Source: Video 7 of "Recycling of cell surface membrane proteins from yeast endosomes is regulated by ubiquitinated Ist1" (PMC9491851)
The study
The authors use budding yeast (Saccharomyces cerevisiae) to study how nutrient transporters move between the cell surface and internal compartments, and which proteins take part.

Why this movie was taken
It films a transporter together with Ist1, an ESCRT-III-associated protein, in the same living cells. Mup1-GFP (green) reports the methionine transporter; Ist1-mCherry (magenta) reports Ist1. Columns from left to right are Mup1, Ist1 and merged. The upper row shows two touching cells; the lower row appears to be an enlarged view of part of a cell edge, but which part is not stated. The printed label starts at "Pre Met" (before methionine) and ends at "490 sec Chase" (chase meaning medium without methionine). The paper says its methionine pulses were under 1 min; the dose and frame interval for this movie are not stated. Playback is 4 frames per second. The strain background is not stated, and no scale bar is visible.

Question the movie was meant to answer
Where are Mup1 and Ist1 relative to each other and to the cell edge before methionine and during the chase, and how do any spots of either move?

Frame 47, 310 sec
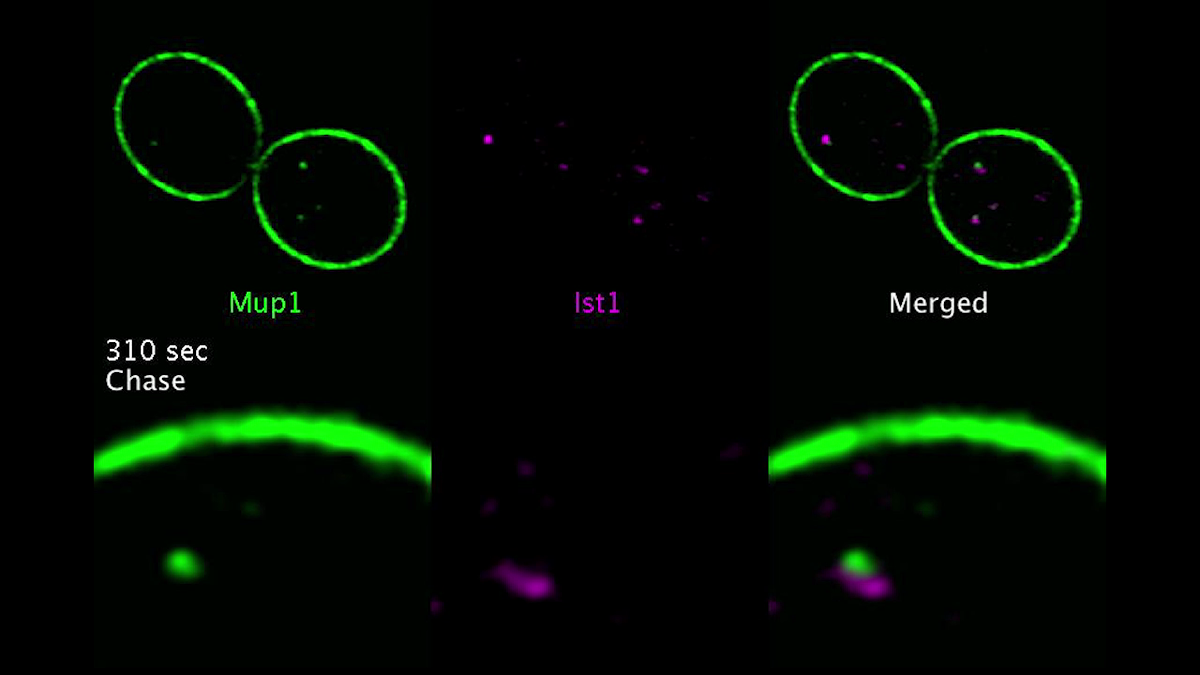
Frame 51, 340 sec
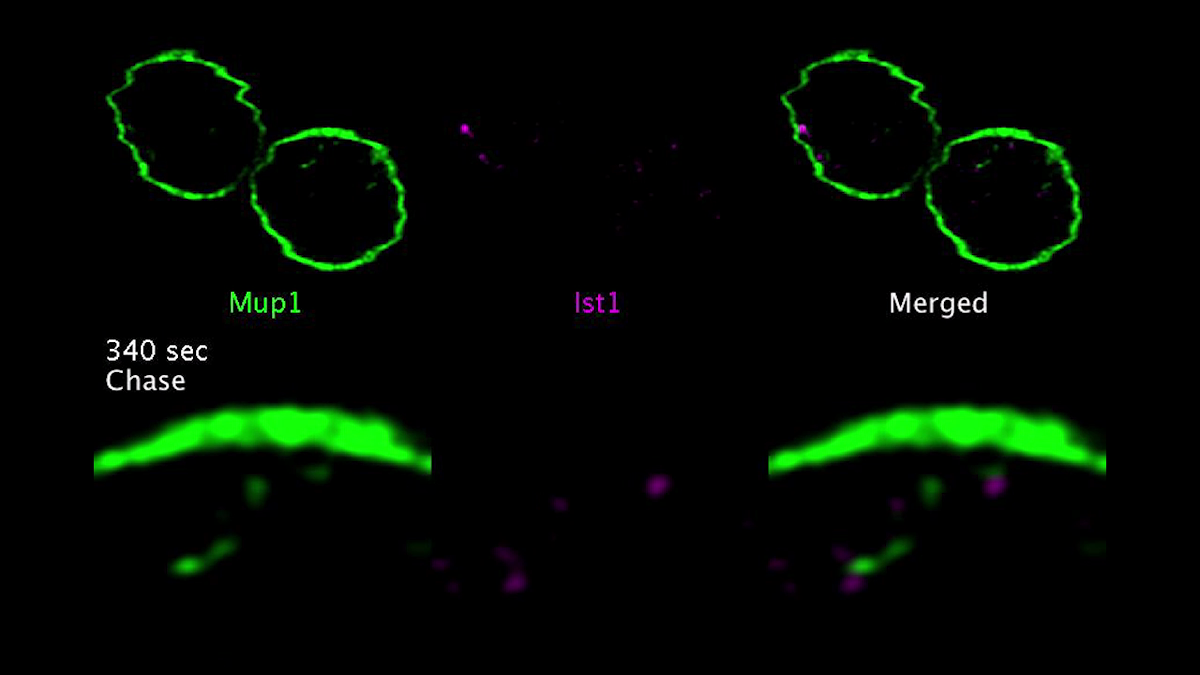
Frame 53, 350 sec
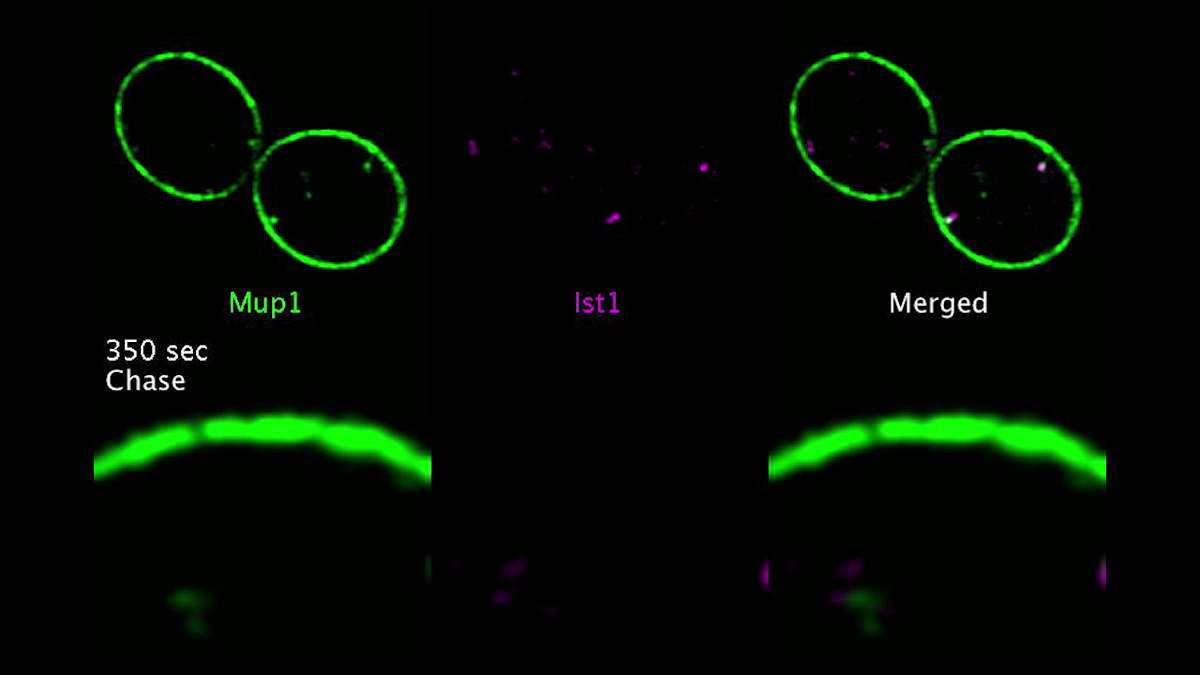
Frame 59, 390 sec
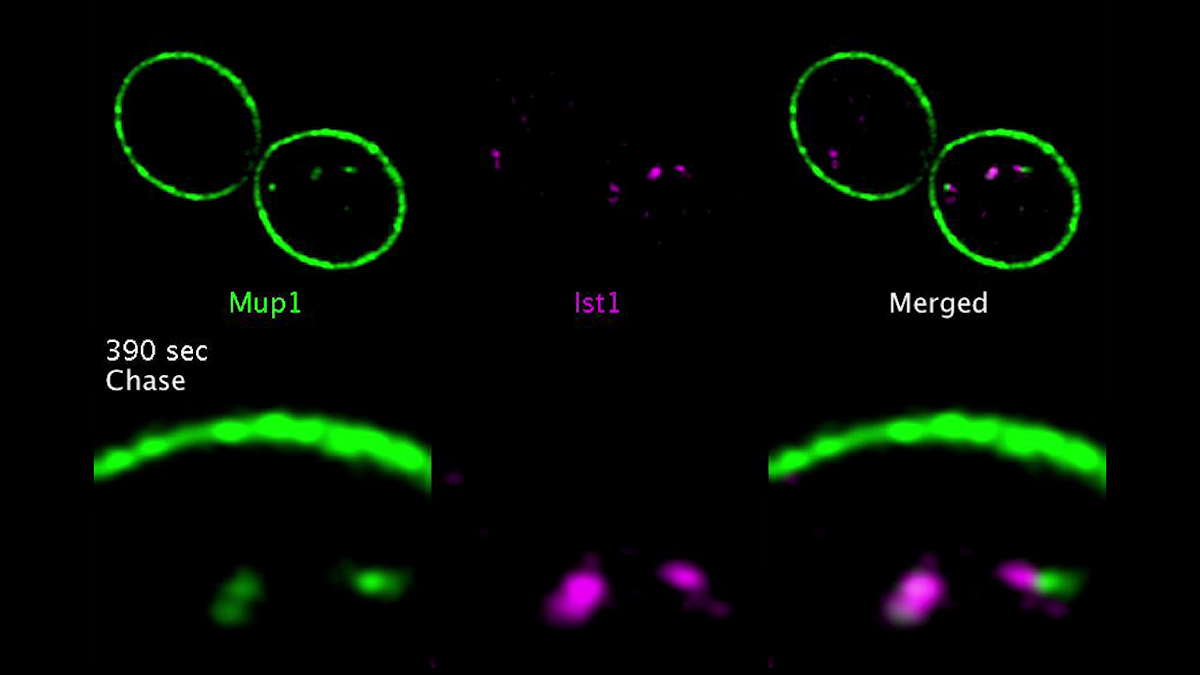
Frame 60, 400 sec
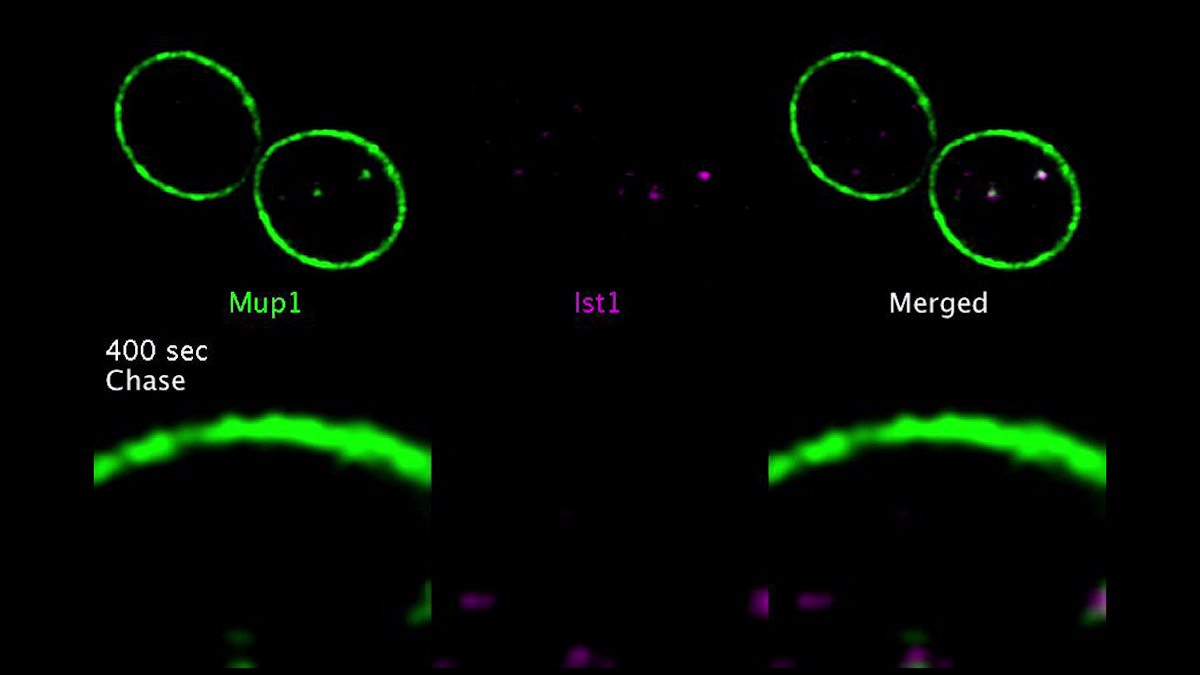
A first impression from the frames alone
Late shift from brief shallow cargo spots to a persistent deep Mup1-Ist1 store. Seen: until about 290 s internal Mup1 is mostly small and near the membrane. From 300 s brighter Mup1 recurs deep in the cell with Ist1 in almost every view until it fragments near 470 s. Unexplained: a pulse under a minute followed by methionine-free chase might be expected to give early internal cargo that then declines, but this pool rises late. Inference: endosomes may be coalescing, cargo may be held at a slow sorting step, or uptake may continue after the pulse. One plane in one cell cannot separate these.

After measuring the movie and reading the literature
Late, deep Mup1-Ist1 pool after a methionine pulse
In one of the two yeast cells filmed, the methionine transporter first shows as brief specks just under the surface and then, from about five minutes, as bright spots deeper inside the cell beside Ist1, which fits the slow filling of endosomes that the paper already reports for the first 15 minutes after the pulse.

Missing first: no whole-cell volume, no movie without methionine, and 10 s gaps too long to follow single spots. The cause of the change is therefore untested.

After a short methionine pulse yeast cells take some Mup1 from the surface and, in methionine-free medium, are said to return it. The first reader saw that in the enlarged cell of Video 7 internal Mup1 changes from brief shallow spots to a bright deep pool from about 300 s.

The change is real in that cell, 1 of the 2 filmed. Internal Mup1 rose about four- to six-fold, from means of 2,900-3,700 units at 90-290 s to 13,600 and then 17,600, and signal well inside the cell was present in 20 of 20 later images. The deep series splits best at 300 s and beats every circular shift (p=0.020). The pool peaks near 440 s and is in pieces at 470 s.

Several results narrow this. The neighbour does not rise. Ist1 pairing is not specially late: 77% of Mup1 spots before 300 s and 82% after, against 4% and 11% when rotated. Interior Ist1 rises too, so either more Ist1-bearing endosomes are loaded or more have entered the plane. Seven early images exceed 5,000 units, the late pool dips sharply at times, and shallow signal does not fall as deep signal grows. Thus the movie shows no transfer from shallow to deep.

A late rise is not unusual among these movies at seconds resolution. With cells refitted in every frame, 4 of 4 cells in V2 and V3 fill late, making 5 of 6 with this movie, though their label does not show when methionine was removed. Over minutes, V4's upper cell is loaded early and then empties, its lower cell stays low, and neither V5 cell rises.

The source paper states that intracellular Mup1 accumulates for 0-15 min and mostly clears over the next 15; Figures 2B and 3A-D show it, with Vps4 correlation rising over 5-min windows. This movie ends at 490 s, within the filling phase. In constant methionine, Mup1 reaches endosomal puncta by 5 min (PMC9584418), and alpha-factor puncta brighten between 5 and 10 min (PMC10361720).

The best account (75%) is delayed collection in deep Ist1/Vps4 endosomes. Movement into the plane is the main rival (15%). Continued uptake and slow Ist1-dependent sorting may contribute; no test here separates them, and Figures 4G and 7F bear on Ist1 only at steady state. What remains new is depth and timing in one cell, so interest is low.

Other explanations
1) Endosomes drift into the single plane with no change in total: 15% as main cause, and surely part of the image-to-image jumps. For: rebuttal says scanning was restricted to a '2D volume'; Ist1 rises together with Mup1 in the same cell, as plane entry would give; neighbour silent. Against: signal in 20 of 20 late images; 4 of 4 cells in V2 and V3 rise too. Not excluded without volumes.
2) Display or bleach-correction scaling: 3%. For: histogram matching; rims fade in V2 and V3 (V3 upper 68 to 29), so correction could lift their spots. Against: main-movie rim flat, neighbour in the same images does not rise, offset step at a different time.
3) Residual methionine or continuing uptake after the pulse: cannot be separated from delayed arrival; about 35% likely to contribute. Undiminished shallow signal to about 400 s favours it.
4) Cargo held at a slow Ist1-dependent sorting step: perhaps 30% likely to contribute. The paper finds Mup1 kept in Vps4 endosomes in ist1 mutants and with lysine-less Ist1 (Fig 7F), at steady state; no perturbation here.
5) Delivery to the vacuole: under 10%. Blots find no extra vacuolar GFP after 1 or 5 min pulses; a reviewer doubted their sensitivity.

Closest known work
Nearest: PMC9491851, the source (opened): same cargo, protocol, delay and Vps4/Ist1 endosome. Left as new: only the depth and timing of the Mup1-Ist1 pool in 1 of 2 cells. PMC9584418 (opened): in continuous methionine Mup1-GFP is on endosomal puncta at 5 min and in the vacuole by 30 min; similar arrival, but no washout and no Ist1. PMC10361720 (opened): alpha-factor puncta rise in number and intensity between 5 and 10 min, and it summarises earlier work in which Vps21 compartments fuse and enlarge; other cargo and markers. PMC7338053 (opening of abstract only): kinetics of biosynthetic cargo through prevacuolar endosomes.

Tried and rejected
Display offset and rim change as causes. 'Ist1 pairs only late' rejected: 77% early, 82% late. Cell-area readings are unusable where the segmentation opened at the cell contact; the usable ones shrink about 8% (13,965 to 12,864 px), so a slight focus change is not excluded. First automatic segmentation of the other movies failed. The second (registered ellipses) was contaminated: it gave V3 lower cell a higher early than late mean (65,090 against 51,608), V4 lower cell a false rise and V4 upper false values at frames 51-54. Refitting the ellipse in every frame and rejecting frames touching the rim (13 of 66 in V3 lower, 3 of 66 in V3 upper) removed these: V4 lower is at zero from frame 29; V2 and V3 numbers in this report are from a check. File labels are shifted by one from the legends: V1 is mEos, V2 Vps4, V3 Sec7, V4 Vps4, V5 Sec7.

